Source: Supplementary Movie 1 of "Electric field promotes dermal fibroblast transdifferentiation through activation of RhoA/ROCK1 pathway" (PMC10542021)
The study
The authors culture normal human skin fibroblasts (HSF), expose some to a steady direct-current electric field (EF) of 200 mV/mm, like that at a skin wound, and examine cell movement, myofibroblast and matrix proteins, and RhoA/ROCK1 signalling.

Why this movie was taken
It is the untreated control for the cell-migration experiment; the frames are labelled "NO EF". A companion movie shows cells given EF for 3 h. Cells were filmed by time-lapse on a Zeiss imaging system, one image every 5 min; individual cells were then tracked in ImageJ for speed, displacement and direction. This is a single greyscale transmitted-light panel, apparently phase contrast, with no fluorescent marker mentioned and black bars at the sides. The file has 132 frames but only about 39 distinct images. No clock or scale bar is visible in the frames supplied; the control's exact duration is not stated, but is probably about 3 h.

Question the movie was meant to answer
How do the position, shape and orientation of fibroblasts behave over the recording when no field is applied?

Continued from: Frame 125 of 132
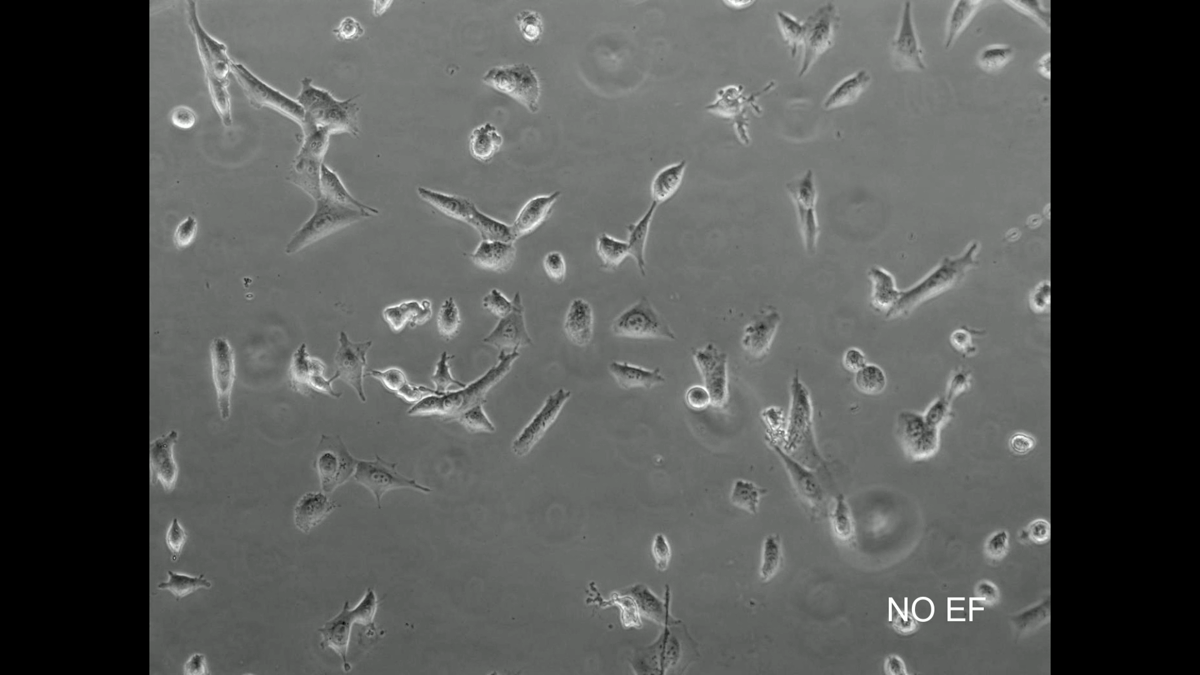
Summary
These fibroblasts repeatedly change shape as protrusion and adhesion compete with actomyosin contraction, and several divide. The file holds 36 distinct images, so at 5 min each it covers about 175 min; the times below are estimates. At the start, spread spindles and stellate cells mixed with round cells. By 20 min (frame 14), some round cells had flattened or grown processes, while other cells lost side arms. By 40 min, several spread cells had contracted, and one former stellate cell had rounded into a sphere. From about 40 to 135 min, six of roughly 90 cells appear to divide, three of them by 65 min (frame 46). Two of the six, the former stellate cell and one at the right margin, were seen rounding up first, so some contraction here was preparation for mitosis. Between 65 and 160 min, lamellae regrew and withdrew while long tails shortened, sometimes within one imaging step, probably as strained adhesions failed. At about 175 min (frame 125), most bodies remained near their starting places. The molecules, including RhoA/ROCK1, were not imaged, so their roles are inferred from other work.

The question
Without a field, fibroblasts change shape often but hardly travel. Half of 52 tracked cells or cell groups end within about 7 px of where they began, roughly 15% of a typical cell length, and nine in ten within about 17 px. Their average displacement is under 2 px, partly image shift, so no heading is shared. Overall alignment is weak and falls further. Frames 1, 64 and 125 show this best. Orientation is often retained in established spindles, but some cells gain a new axis after losing or growing processes. Polarity need not produce travel: the upper elongated cell keeps its lamella on one side with little advance. In the companion movie with the field, long axes turn increasingly across the field line. That culture is denser and starts partly clouded, so the comparison is not perfectly matched.

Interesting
First, daughters differ in how soon they respread. Beside the spindle at right and on the upper-left spindle, one daughter flattens within about 25 to 50 min, and the last pair's lower daughter stretches toward its neighbour in about 50 min. The isolated pair makes no process for about 110 min; it dims, and one daughter shrinks at the end. Contact with a neighbour or its matrix may help, or this pair may be unhealthy. I am sure of the difference, not its cause. Longer filming on fibronectin, with adhesion and death reporters, would test it.

Second, some long cells end much shorter: the tall left spindle loses just over half its length. Yet the area covered by cells stays near 11% of the field, so this is not a population-wide collapse. Recent plating, imaging stress or high contractility could explain it. Measure all cell lengths, vary light dose and plating time, and inhibit ROCK.

Third, material left near the spindle at right after its tail failed persists as small rounded bodies to frame 125. It is probably torn cytoplasm, since adhesion can outlast the membrane; migrasome-like vesicles are less likely. Confidence is moderate. Membrane and nuclear dyes, plus adhesion labelling, would separate these.

